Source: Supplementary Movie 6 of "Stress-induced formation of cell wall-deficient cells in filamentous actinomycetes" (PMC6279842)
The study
The authors grow the soil bacterium Kitasatospora viridifaciens, normally a walled, thread-forming (mycelial) organism, in media with high levels of sucrose or other osmolytes, and examine the growth and shape of the cells. M2 is a cell line, deficient in cell wall, isolated from one of their long-term high-sucrose cultures.

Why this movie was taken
It is one of several time-lapses made to follow live cells of M2 and a sister line. Cells were grown for 48 h, resuspended in fresh liquid medium with high sucrose (LPB: 0.64 M sucrose, 25 mM MgCl2) and placed in a chamber slide at 30 °C. Single grey panel that looks like transmitted light; no stain or fluorescent marker is mentioned. Each frame is an average projection of in-focus planes (1 µm spacing, 40x water immersion objective), one every 5 min; the clock printed in the frames runs from 0 to 700 min. Scale bar 5 µm.

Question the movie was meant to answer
What happens to M2 cells over time in high-sucrose medium, and how do their shape, size and number behave?

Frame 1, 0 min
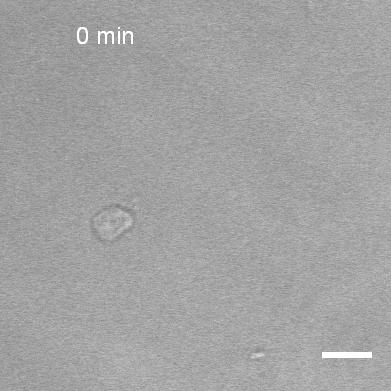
Kitasatospora viridifaciens normally grows as walled hyphae: peptidoglycan holds back turgor, and new wall inserted at the tips sets the thread shape. M2 is deficient in that wall, so its boundary is essentially the plasma membrane, and 0.64 M sucrose must balance the cytoplasm osmotically to keep it from bursting, with Mg2+ probably helping to stabilise the membrane. In other wall-deficient bacteria (L-forms), proliferation does not need the FtsZ division machinery. Excess membrane synthesis raises surface area relative to volume, and the cell then deforms, blebs or tubulates and breaks into viable pieces. The movie asks whether a single M2 cell can grow and multiply this way, or whether it only swells, lyses or rebuilds a wall and returns to hyphal growth.

At the start, one cell lies alone, so any descendants should be traceable to it. It is about 4 µm across, far wider than a typical hypha of roughly 1 µm, and shows no filament. Its outline is slightly angular rather than a taut sphere, which suggests a slack membrane with surface to spare, perhaps after resuspension. Uneven internal contrast, which comes from refractive index, may reflect dense cytoplasm or internal vesicles; without a stain I cannot tell. One frame cannot yet show that it is growing.

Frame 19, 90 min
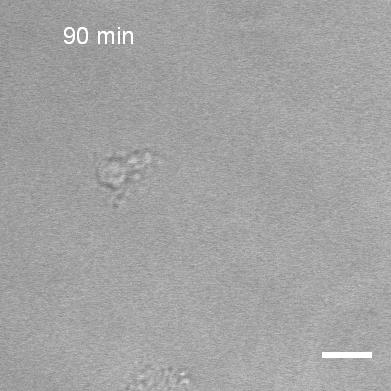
The M2 cell is deforming and pushing out membrane protrusions rather than simply swelling. It loses its compact outline within 15–30 min, is lobed by 45 min, and at 60 min is a curved body with a finger about 1.5 µm long. By 90 min a body roughly 3 µm wide carries knobbly chains of small blobs on two sides, spanning about 6 µm.

This fits membrane area outpacing volume: without a wall, surplus membrane can fold into tubes and blebs, and narrow necks may later pinch off. The finger does not persist as a straight, lengthening filament, which argues against hyphal outgrowth, and the body keeps its contrast, which argues against wholesale lysis. Local membrane damage remains possible. Whether the blobs have separated or contain DNA is unresolved, and tumbling through focus prevents a volume estimate.

A second granular cluster comes into view at the field edge, probably because the whole field drifts by about 4 µm in the first 40 min. It lies about 20 µm away, so bodies that stay close to this cell can still be counted as its descendants.

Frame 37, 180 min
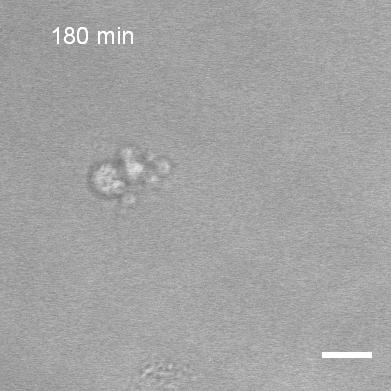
The M2 cell's blebs are becoming distinct, rounded bodies beside the parent. By 105 min, the knobbly chain has been replaced by a compact lobe. By 135 min, a sphere about 2 µm across abuts the main body, with smaller blobs around both. At 180 min, the main body has about four or five smaller bodies beside it, and the group spans roughly 8 µm.

Rounding is what a fluid membrane without a rigid wall should do once a tube constricts into beads, as tension minimises area around each enclosed volume. The main body also appears to enlarge, from about 3 to 3.5 µm, despite this budding. That suggests real growth rather than simple partitioning, although focus changes make the gain uncertain.

The persistent spheres weaken the membrane-damage reading. Their staying together may mean thin tethers or mere adhesion, so completed division and inheritance of DNA remain unproven. No hypha has emerged.

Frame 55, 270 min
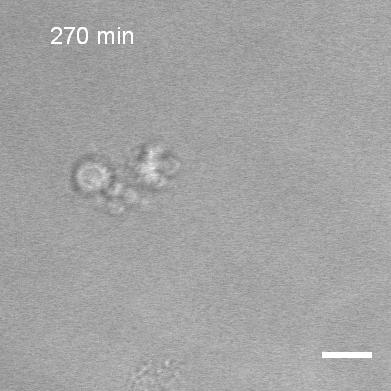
The M2 lineage now has a second active centre: the largest daughter body is lobing and budding, not just its parent. At 185–200 min this daughter abuts the main body and already carries a lobe on its far side. It looks like one compact oval at 210–215 min, carries a rounded bleb again by 225 min, is irregular by 240 min, and is a knobbly cluster about 4 µm long by 255 min. The first lobe may have relaxed back or turned out of view. A gap of roughly 2 µm then opens between the daughter and the parent, persisting at 270 min as the group reaches about 11 µm. No broad cytoplasmic bridge remains, so the two have probably separated, though a thin tether could escape detection.

The parent meanwhile becomes a smooth sphere about 3.5–4 µm across, with several beads beside it. Probably it has spent its surplus membrane on progeny while its volume held or grew, leaving little slack for new blebs. Renewed deformation in the daughter suggests it is metabolically active and probably inherited DNA, but small neighbours sticking to it could mimic budding. Beads fade and return with focus, so exact counts are unreliable.

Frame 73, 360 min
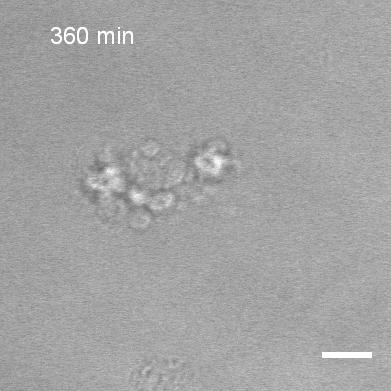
The M2 lineage is now adding both cell material and number. The small progeny grow from about 1–1.4 µm to roughly 2 µm by 345 min, when about eight or nine bodies can be distinguished. The group lengthens from 11 to nearly 17 µm, and its projected area rises from about 64 to 100 µm². Enlarging progeny suggest active synthesis, and probably inherited genomes, although osmotic swelling could contribute.

The budding daughter resolves by 285 min into two rounded bodies, which move away from the parent together. Their centres stay only about 2.2–2.9 µm apart and their outlines overlap again at 350–360 min, so they are still attached, adhering or simply overlapping in projection. The larger one becomes irregular again by 360 min. The parent stays spherical until about 300 min, then grows uneven from 330 min and is knobbly by 360 min. Its smooth phase was therefore a pause, not lasting exhaustion of membrane as I suggested; probably surface synthesis again outpaced volume.

At 360 min, a pale granular patch replaces distinct progeny at the group's centre. It could be fine blebbing, lysis or defocus. Still, no hyphae appear.

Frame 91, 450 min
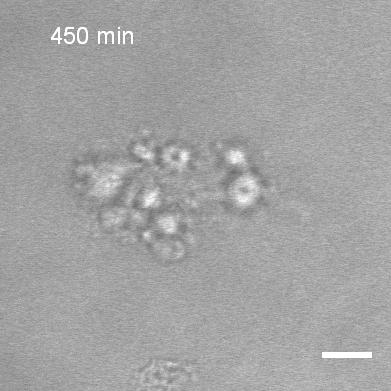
The M2 lineage keeps multiplying, with cells alternating between irregular and rounded shapes. The larger separated daughter already rounds into a ring-like sphere with a darker centre at 385–400 min, turns lumpy at 405–420 min, and is round again by 435 min, roughly 3 µm across. A gap opens between it and its smaller companion from about 425 min. Rounding, roughening and rounding again within an hour means that its surplus membrane can be taken back as well as shed. The dark centre returns with each round phase, so an internal vesicle is possible, though focus could also produce it. A second progeny cell, about 2.5 µm across, shows a similar dark centre from about 425 min.

The pale central patch at 360 min was not wholesale lysis: round bodies of about 2 µm are distinct around it by 405 min. About ten to twelve bodies are now distinguishable, and the group spreads from about 16 × 9 to 20 × 13 µm, probably through growth and crowding plus drift.

The original parent, however, becomes a broad, pale granular mass by 395 min. It may be fragmenting into fine blebs, but lysis or defocus is possible. No hypha emerges.

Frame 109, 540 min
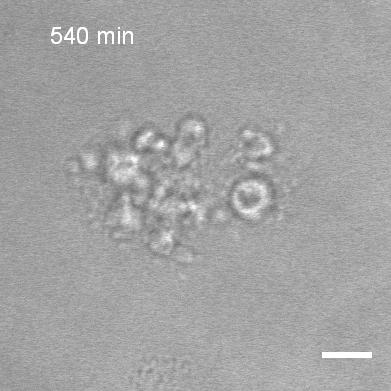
The M2 lineage keeps growing and dividing irregularly, and its cells are out of step. One progeny cell, a ring with a dark centre at 465 min, lengthens by 480 min and shows two lobes from 485 min. At 540 min the lobes still touch, about 5 µm end to end, so constriction may be incomplete, or separated sisters may adhere. Such uneven timing fits shape instability driven by local membrane surplus better than a regulated septum, though no division protein is visible.

The larger separated daughter briefly becomes pear-shaped at 480 min, then rounds and widens from about 3 to 3.5 µm. Its dark centre widens too, from about 0.8 to 1.5 µm, also when frames of similar contrast are compared, so focus alone does not explain it. An internal vesicle is therefore the likeliest structure, and its filling accounts for part of the cell's expansion; real growth or osmotic swelling could add the rest. Its companion enlarges and becomes lobed.

A compact, lobed body re-emerges where the parent lay, weakening my lysis reading, while two central cells give way to fine granules, through blebbing, lysis or defocus. The group reaches about 22 × 15 µm, without hyphae.

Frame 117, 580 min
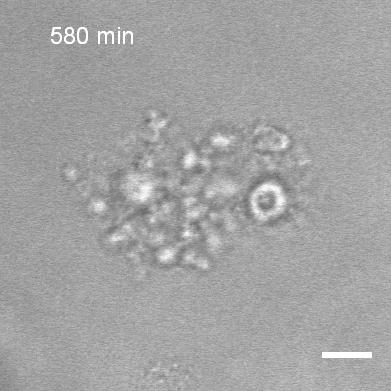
The M2 lineage is fragmenting into more, smaller bodies. The two-lobed cell that still looked joined at 540 min resolves by 545 min into two compact bodies. They stay distinct, with centres about 3 µm apart and then nearly 4 µm by 580 min, so constriction has probably finished, although a fine tether could be invisible. The centre, granular before, now contains many separate bodies of roughly 1-1.5 µm. Their persistence as a population favours repeated budding over wholesale lysis, but some may be empty vesicles without DNA, and focus changes prevent a reliable count.

The large smooth daughter does not bud, and its outer width holds at about 3.5-4 µm. Inside, however, the dark zone widens from about 1.5 to nearly 2 µm, so the surrounding cytoplasm looks like a thinner shell. The likeliest reading is a vesicle that keeps filling or fusing within a cell whose outer surface is no longer in excess. Its companion alternates between compact and irregular, ending elongated and faint; it may be reshaping, losing contents or leaving focus. The group spreads to about 25 × 17 µm, still without hyphae.

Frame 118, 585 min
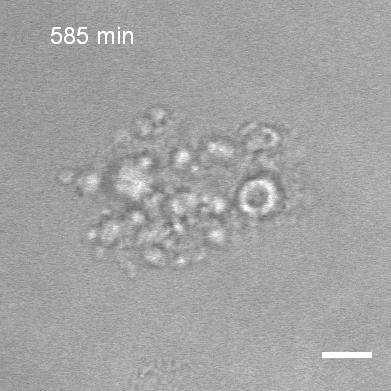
The M2 lineage mostly rearranges in these five minutes, too short a step to measure growth. Small bodies shift by a micron or more relative to one another. At the outer edge, away from the large daughter, two that were about 4 µm apart now appear only about 2.5 µm apart, if I have matched them correctly. Such loose movement suggests that many are separate cells or vesicles, held by weak adhesion or flexible tethers rather than a shared wall. Thermal motion and chamber drift probably suffice to move them, without motility.

The large daughter remains a smooth sphere, still within its earlier 3.5-4 µm range, so it is intact and not budding. Its companion now shows a small ring-like lobe at one end, making reshaping or refocusing likelier than loss of contents. The bead on the broad granular body is probably not new: a bright bead sat against the same side at 575 min and a small one slightly off it at 580 min. Its repeated return suggests an adherent vesicle or a bud that has not pinched off. No hypha emerges.

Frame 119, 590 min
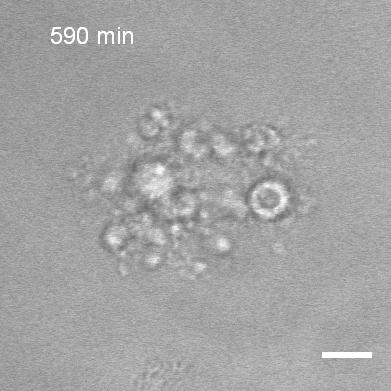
The M2 lineage again rearranges rather than visibly growing, and it does not move as a rigid block. The broad granular body shifts about 2 µm toward the large daughter, which itself moves only about 1 µm the same way, so the gap between them closes by roughly 1 µm. A common drift plus loose sliding between neighbours would explain this, as expected for cells without a shared wall.

The bead beside the granular body appears to travel with it and now overlaps its outline. That favours a bud or adherent vesicle over a passing neighbour, though overlap at different depths remains possible. A compact cell nearby now looks broader and curved, and the large daughter's companion shows two lobes instead of one ring. Soft membranes can reshape this fast, but tumbling or refocusing could look the same, so I count no new division.

The large daughter stays a smooth sphere of about 3.5-4 µm, still without buds. No hypha appears.

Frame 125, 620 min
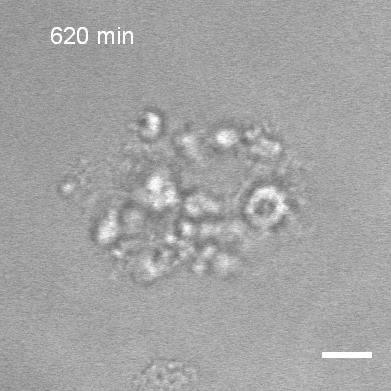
The M2 lineage keeps reshaping, and lobing comes and goes in the group's interior. The broad granular body, about 4 µm across with one bead at 590 min, carries three or four dense knobs at 595–600 min, looks more like one mass with a dense spot at 605–610 min, and by 620 min again shows two or three compact lobes. Surplus membrane may be gathering the contents into compartments that stay connected; this further weakens my earlier lysis reading, although turning and refocusing contribute. Beside it, a small ring-like cell gives way to a knobbly body about 3.5 µm long, probably by the same process, but crowding makes its identity uncertain. At the outer edge, a smooth cell about 2 µm wide beside a lobed one gives way to two or three dense beads at 605–615 min, and by 620 min to a single ring-like body with a dense crescent.

The large daughter is intact, still about 4 µm across with its dark internal zone, but less perfectly round: it is slightly oval at times from 600 min, and at 615–620 min its rim has a small outward knob. It may be regaining slack membrane, or a neighbour may be touching it.

The group stays about 24-25 × 17 µm, so this is mainly subdivision and rearrangement. No hypha appears.

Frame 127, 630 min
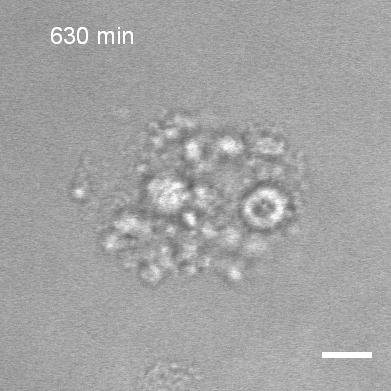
The M2 lineage keeps remodelling, and much of its lobing proves reversible. The interior granular body still shows two or three lobes at 625 min but is again a single rough mass about 4 µm across at 630 min. Its lobes probably stay joined beneath a shared membrane and can relax back, although overlap or refocusing could also hide them. The neighbouring knobbly body looks like a compact ring at 625 min, then pale and granular.

At the group's outer edge, the ring-like cell with the dense crescent is replaced at 625 min by a small, dense body trailing paler blobs, then by a loose cluster of granules. The cell may be drawing out into a beaded string, with most of its dense content kept at one end; rapid fragmentation, lysis or neighbours drifting into view remain possible.

The large daughter looks smoothly round again at about 4 µm, with no lasting knob, so last interval's bump was not sustained budding. No hypha appears.

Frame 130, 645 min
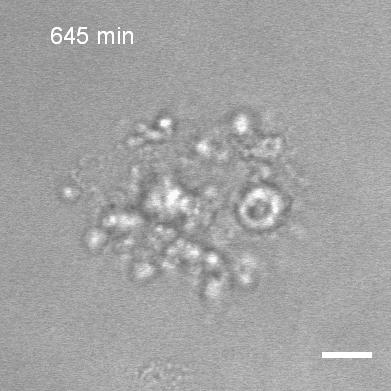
The M2 lineage is still turning cells into beaded, lobed forms, and its pieces are spreading apart. The interior granular body is one mass with a dense lower lobe at 635 min, looks curved around a notch by 640 min, and by 645 min has uneven lobes with small beads on the side toward the large daughter. Because its earlier lobes relaxed, I would call this renewed deformation, not division.

At the outer edge where a ring-like cell stood at 620 min, the loose granules line up as two thin strands at 635 min and become a crooked chain about 4-5 µm long with a dense bead at its end, visible at both 640 and 645 min. No ring returns there, so the cell has probably drawn out into a tube that beads, as surplus membrane does in other L-forms, where such strings can keep the cytoplasm connected (PMC5123018). Adhering neighbours could look alike. A slender interior streak at 635 min is gone by 640 min, so it was no lasting hypha.

The large daughter stays intact at 4-4.5 µm, without buds. The group reaches about 24 × 20 µm, mostly by loosening.

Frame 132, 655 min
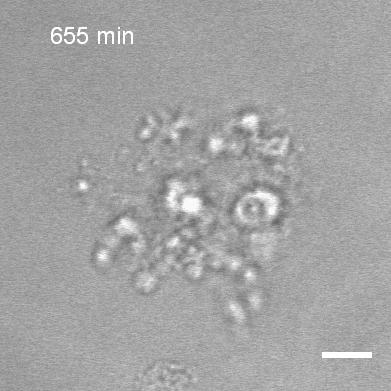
The M2 lineage keeps folding into lobes and beaded strings, then rearranging them within minutes. The interior granular body shows four or five lobes at 650 min, but by 655 min a dense, rounded body about 2 µm across sits against a curved lobe. Surplus membrane may be gathering the contents into fewer compartments, but earlier lobes here relaxed, so I would not call this division.

The outer chain is slender with a dense end bead at 650 min; two short pieces about 3 µm apart occupy that region at 655 min. It may have broken at a neck, or refocusing may hide the link. On the opposite side, bodies line up in a beaded row nearly 8 µm long at 650 min, then appear scattered, so this was no lasting hypha.

The large daughter, already slightly oval at 645 min, stays oval at about 4.4 × 3.5 µm, now with an inner ring and a rim thicker on one side. This favours an off-centre internal vesicle displacing cytoplasm, though diffraction could contribute. It has no clear bud.

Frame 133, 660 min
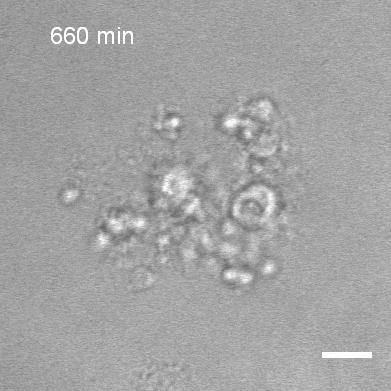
The M2 lineage keeps remodelling and regrouping, with no division I can confirm. In the interior body, the dense compartment seen at 655 min does not last: the curved lobe beside it gives way to a granular, ring-like body nearly 3 µm across, with only a smaller, paler piece alongside. The contents may have redistributed through a still-open connection, or the body may have tumbled through focus.

The outer chain's two pieces are replaced by one compact cluster about 2.5 µm wide, so last interval's possible break is now doubtful; a flexible tether folding up, or adhesive pieces drifting together, fits as well. Bodies at other edges also draw into tighter clumps, as loosely attached, wall-less cells could do without growing.

The large daughter keeps its oval shape, about 4.4 × 3.6 µm, but its long axis turns by about 20°. Its inner ring now lies nearer a different part of the rim, so the ring seems to turn with the cell, as an internal vesicle would. It shows no clear bud, and no hypha emerges.

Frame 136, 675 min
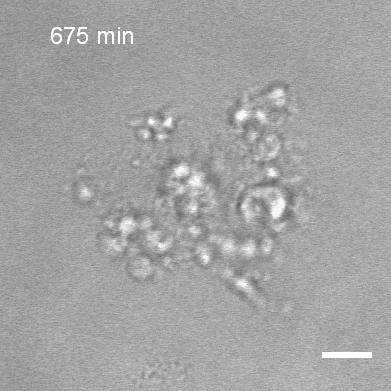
The M2 lineage is still reshaping into beads and tubes. The outer cluster opens over 665-670 min into four or five dense beads spanning about 4 µm, so it was several compartments folded or stuck together, not one re-fused cell. The interior body turns lobed, then granular, and by 675 min carries two dense beads above a paler remainder; given its history, I would not call this division.

At the group's far edge, a paired body gives way to an irregular protrusion by 665-670 min and a slender, tapering piece about 5 µm long at 675 min. It is probably a membrane tube drawn out from surplus surface, since earlier slender forms here collapsed or beaded, but aligned neighbours or a hypha-like outgrowth remain possible until it persists.

The large daughter hardly changes size, at about 4.5 × 3.6 µm, but one side of its rim thickens steadily opposite the inner ring. An eccentric vesicle may be crowding cytoplasm into a crescent, so this is redistribution inside the cell rather than growth, though an overlapping neighbour could contribute. It has no clear bud.

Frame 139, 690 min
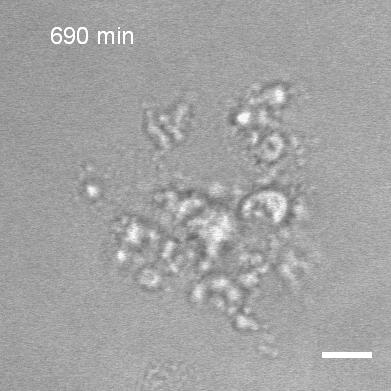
The M2 lineage keeps switching between beads, strands and rounded bodies, and the slender edge piece was not a hypha. By 680 min it is no longer visible as a thread; compact beads occupy that edge at 685 min, then an arched row of beads with small pieces trailing outward. A membrane tube breaking up or folding would fit, but so would loosely attached neighbours realigning. The outer cluster shows slender strands at 680 min, beads at 685 min and two strands 3-4 µm long at 690 min, so flexible beaded tubes turning through focus are likelier than repeated division.

In the interior, the two dense beads give way to a ring-like body about 4 µm across at 685 min, then to curved pieces beside a broad, rough mass. Crowding prevents me from tracing that mass to the ring.

The large daughter's contents form a clearer crescent around its inner ring, which now lies against the faded rim. This strengthens the case for an eccentric vesicle crowding the cytoplasm aside, though an indented membrane would look similar.

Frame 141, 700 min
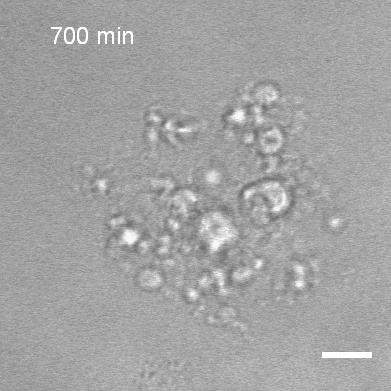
The M2 lineage ends the movie still wall-less in behaviour, with cells rounding and loosening rather than forming hyphae. In the interior, the broad, rough mass contracts by 695 min into a compact body about 3.5-4 µm across, with one dense end, and a curved, beaded piece beside it closes into a ring by 695 min and is a crescent at 700 min. Near the large daughter's companion, an arched, beaded body rounds up to about 2.3 µm wide, as expected when membrane tension smooths a surface that no wall holds in shape. The arched row at the opposite edge loosens into separate beads, while the outer cluster's strands shorten and end as beads and a thin streak, probably tubes turning.

The large daughter, still about 4.6 × 3.5 µm, shows pale material and a faint rim across its formerly open side. This favours an internal vesicle over an indentation. A small body lies beyond it, roughly 1 µm farther out than at 695 min, so it is probably free.

Over 700 min, one 4 µm cell became dozens of varied bodies across about 26 µm. This supports proliferation by irregular budding and fragmentation, though viability and DNA content of each body remain untested.

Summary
M2 cells lack an effective wall, so a fluid membrane in osmotically balancing sucrose sets their shape. When membrane area outpaces volume, the surface probably folds into lobes, tubes and beads, some of which pinch off; in other L-forms this needs no FtsZ (PMC4244569). Here a single cell about 4 µm across deforms within 15–30 min and carries beaded protrusions by 90 min. Rounded progeny surround it by 180 min. The largest daughter already carries a lobe at about 185 min and separates from the parent by 255–270 min. Small progeny enlarge from 1–1.4 to about 2 µm by 345 min, and about ten to twelve bodies are distinguishable by 450 min. One cell elongates from 480 min and resolves into two bodies by 545 min. The group's projected area doubles about every 140 min between 90 and 450 min, then levels off near 180–190 µm² after about 560 min. Later the unequal bodies lobe, relax and rearrange, while the large daughter stays unbudded around an inner compartment that widens. By 700 min dozens of bodies span about 26 µm. No lasting hypha forms.

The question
The movie answers this partly. M2 cells remain without hyphae, change shape repeatedly and increase in number and total material: one cell of about 15 µm² at 0 min, eight or nine bodies and about 100 µm² by 345–360 min, and dozens by 700 min. Net expansion stops in the last two hours, although bodies stacking out of focus could hide further growth. Sizes stay mixed, from about 1 µm beads to a body about 4.6 × 3.5 µm. Separation is best shown at 255–270 and 495–545 min, and progeny growth by 345 min. This supports proliferation by irregular budding and fragmentation. It does not show that every body contains DNA, is alive or is fully detached, and crowding and focus prevent exact counts. Nor does it identify the division machinery or how sucrose acts.

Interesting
1. The large daughter stops visibly budding after about 435 min, yet widens from about 3 to 4.6 × 3.5 µm while its dark inner compartment grows from about 0.8 to 2 µm (450, 540, 590 min) and later moves off-centre (655, 700 min). Surplus membrane may be turning inward: L-forms of this species can make internal vesicles by invagination (PMC9500057), and in a companion M2 movie (Supplementary Movie 5) a round cell's rim visibly folds inward. Confidence is moderate for the vesicle, low for the cause. Test: membrane dye, cytoplasmic GFP and an impermeant dye in the medium.

2. Lobes form and relax within minutes (595–660 min), so final scission, rather than deformation, may limit division. In Listeria L-forms, new vesicles can stay linked by tubes that pass cytoplasm (PMC5123018). Confidence is moderate, because tumbling can mimic relaxation. Test: fast 3D imaging, with photobleaching of cytoplasmic GFP to detect open connections between lobes.

3. Progeny are very unequal: some small ones enlarge by 345 min, while many later bodies stay near 1–1.5 µm. Fragmentation may partition chromosomes randomly, producing both viable cells and empty vesicles. Size variation is clear; the inheritance idea is a guess. Test: track labelled DNA and a growth reporter in separated cells, and ask whether DNA content predicts regrowth.

